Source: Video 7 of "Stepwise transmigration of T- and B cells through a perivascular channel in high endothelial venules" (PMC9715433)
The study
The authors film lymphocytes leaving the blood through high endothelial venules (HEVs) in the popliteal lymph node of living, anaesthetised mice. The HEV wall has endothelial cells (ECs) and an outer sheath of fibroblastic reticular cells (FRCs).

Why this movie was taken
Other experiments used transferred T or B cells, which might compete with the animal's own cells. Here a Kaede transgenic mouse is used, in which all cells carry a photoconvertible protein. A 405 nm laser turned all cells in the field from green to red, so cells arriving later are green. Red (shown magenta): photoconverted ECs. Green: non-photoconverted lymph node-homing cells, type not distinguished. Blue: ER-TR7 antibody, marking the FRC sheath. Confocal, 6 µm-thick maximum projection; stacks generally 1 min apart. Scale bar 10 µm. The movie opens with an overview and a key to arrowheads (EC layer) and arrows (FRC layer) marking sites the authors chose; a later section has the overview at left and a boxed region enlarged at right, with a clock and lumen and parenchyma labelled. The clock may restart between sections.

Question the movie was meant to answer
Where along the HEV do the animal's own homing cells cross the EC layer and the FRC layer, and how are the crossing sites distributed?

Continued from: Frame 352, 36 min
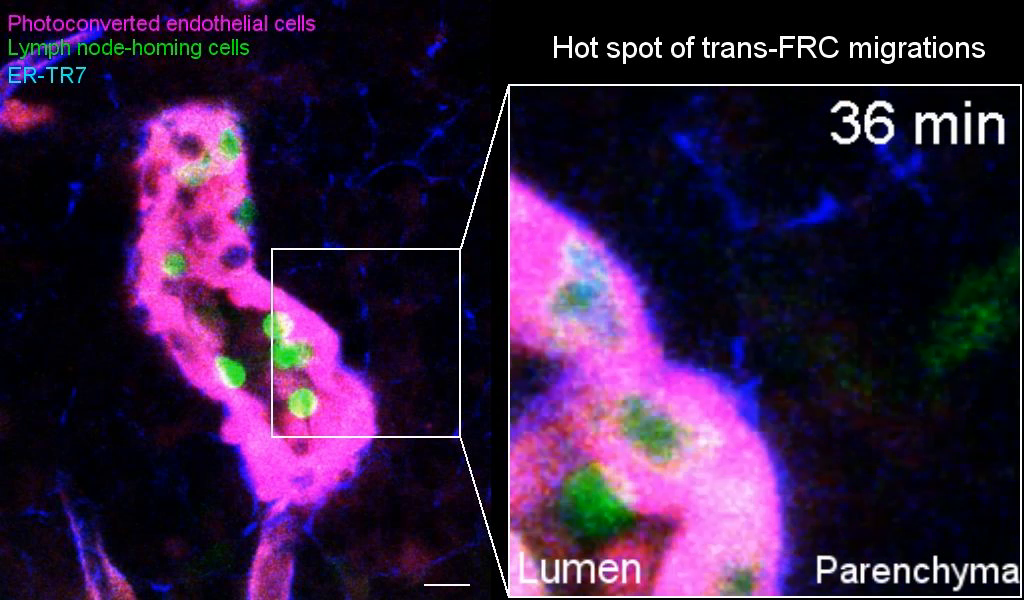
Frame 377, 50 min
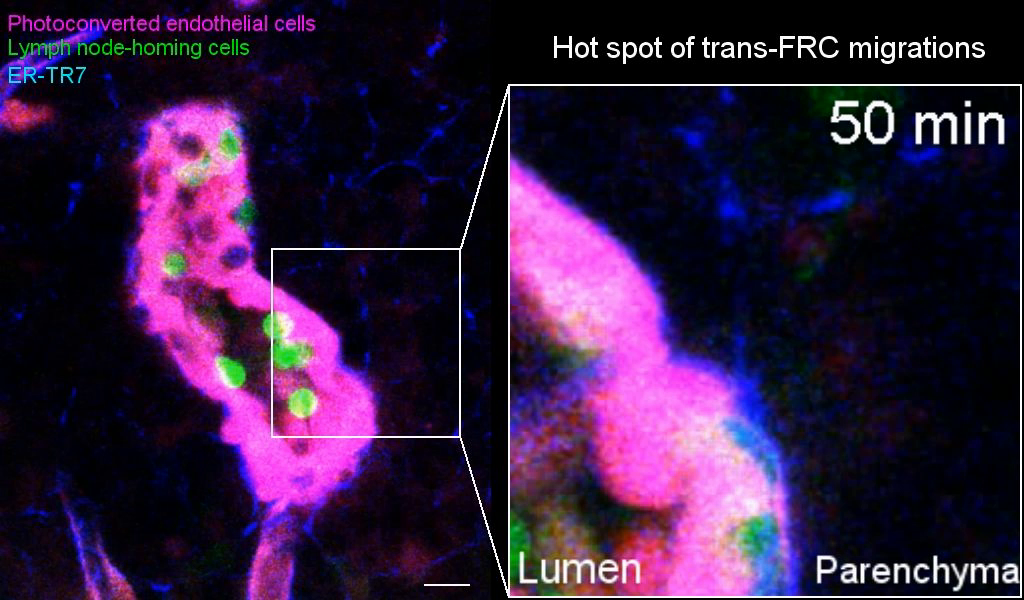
The FRC exit at the indentation reopens for traffic after about 15 min, so the lull was a pause and the site had not closed for good. Faint homing-cell signal appears just outside the indentation at 40 to 41 min, and at 42 cell 8 stretches from there into the parenchyma, its rear still at the sheath. A minute later it has let go and lies about 13 µm further on, beyond a reticular strand it may have used as footing. Its source in the wall is not resolved. The cell that lay just inside the indentation at 39 min was still in the wall at 40 and 41, apparently moving down into the neighbouring bulge as cell 8 emerged. Reaching the exit from inside therefore need not lead to leaving; such cells may slide along the wall instead.

Not every cell outside has just crossed here. At 37 to 39 min an unnumbered cell nears the sheath from the parenchyma and seems to move along its outer face, and at 49 min a round cell sits just outside the neighbouring bulge with no crossing seen. Supply continues, as cells press into the endothelium from the lumen at 42 and 47 min. By 50, below the indentation, one cell lies flattened along the sheath's inner face with another rounded nearby. ER-TR7 remains outside them, which fits crawling or waiting between the barriers.

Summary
The HEV passes blood-borne cells through two barriers in series: a thick endothelium, then a thin ER-TR7-marked FRC sheath. Homing cells are already in the lumen at 0 min, while the parenchyma is nearly empty. By 35 min they occupy the wall and tissue, and by 60 min the parenchyma holds many more, though some may come from other vessels or depths.

In the first enlargement, one luminal corner admits cells in bursts from 2 min to about 70 min; the authors count 12. Most go from luminal edge to embedded within a few minutes, some as an hourglass across the edge. Unnumbered cells enter at other edges too. From 43 min elongated cells lie along the sheath's inner face, suggesting a pause or crawl between barriers.

In the second, cells collect in a pocket under bulging sheath and emerge through the indentation beside it: seven by 26 min, then a lull, and an eighth at about 42 min. Chemokines, integrins and loosened junctions probably guide entry, but none is imaged here.

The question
Partly answered. The movie supports uneven crossing: cells repeatedly enter one endothelial corner (2–12, 16–26, 39–47 and 53–61 min in the first enlargement) and leave through one sheath indentation (3, 11–20, 23–26 and 41–43 min in the second). The two sites lie roughly 25 µm apart in the projected image, so entry and exit need not be directly opposite. Entry is biased at most: the facing corner, near the other marked EC site, takes cells at 5–8 and 32–33 min, and another edge does at 12–18 min. The homing-cell signal just inside that edge is about as high as at the numbered corner.

In the overview, cells also appear outside the other two marked FRC sites (22–23 min on the opposite flank, about 28–35 min beside the tapered tip). The authors chose the sites and numbered cells at one of each kind, no cell is securely traced through both barriers, and thin projections miss other depths. One vessel without a test against random crossing cannot establish the overall distribution.

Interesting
1. Cells leave from a pocket. Cells 1, 2 and 4 lie under bulging ER-TR7 at 2, 10 and 14 min, just before each emerges at the indentation. The bulge may be cells pushing on the sheath, which could help open the pore. Fairly sure of the sequence, not of the force. Test: label FRCs and basement membrane and image the pocket in 3D at shorter intervals.

2. FRC exit paused from about 27 to 40 min while cells sat in that pocket, then resumed at the same place. A cell just inside the indentation at 39 min slid into the neighbouring bulge and did not leave. The pore might narrow and reopen, or cells might lack an exit cue. The lull is fairly clear; its cause is a guess. Test: image labelled FRCs live, and look for the gap by electron microscopy.

3. Cells may choose the entry corner after arrest. Cell 11 touches another luminal edge at 55 min and reaches the corner by 59, and an unnumbered cell puts a thin process into the corner at 49 min but is gone by 51. Low confidence, because identity rests on numbering and depth can shift. Test: faster imaging with LFA-1 or ICAM-1 blockade.

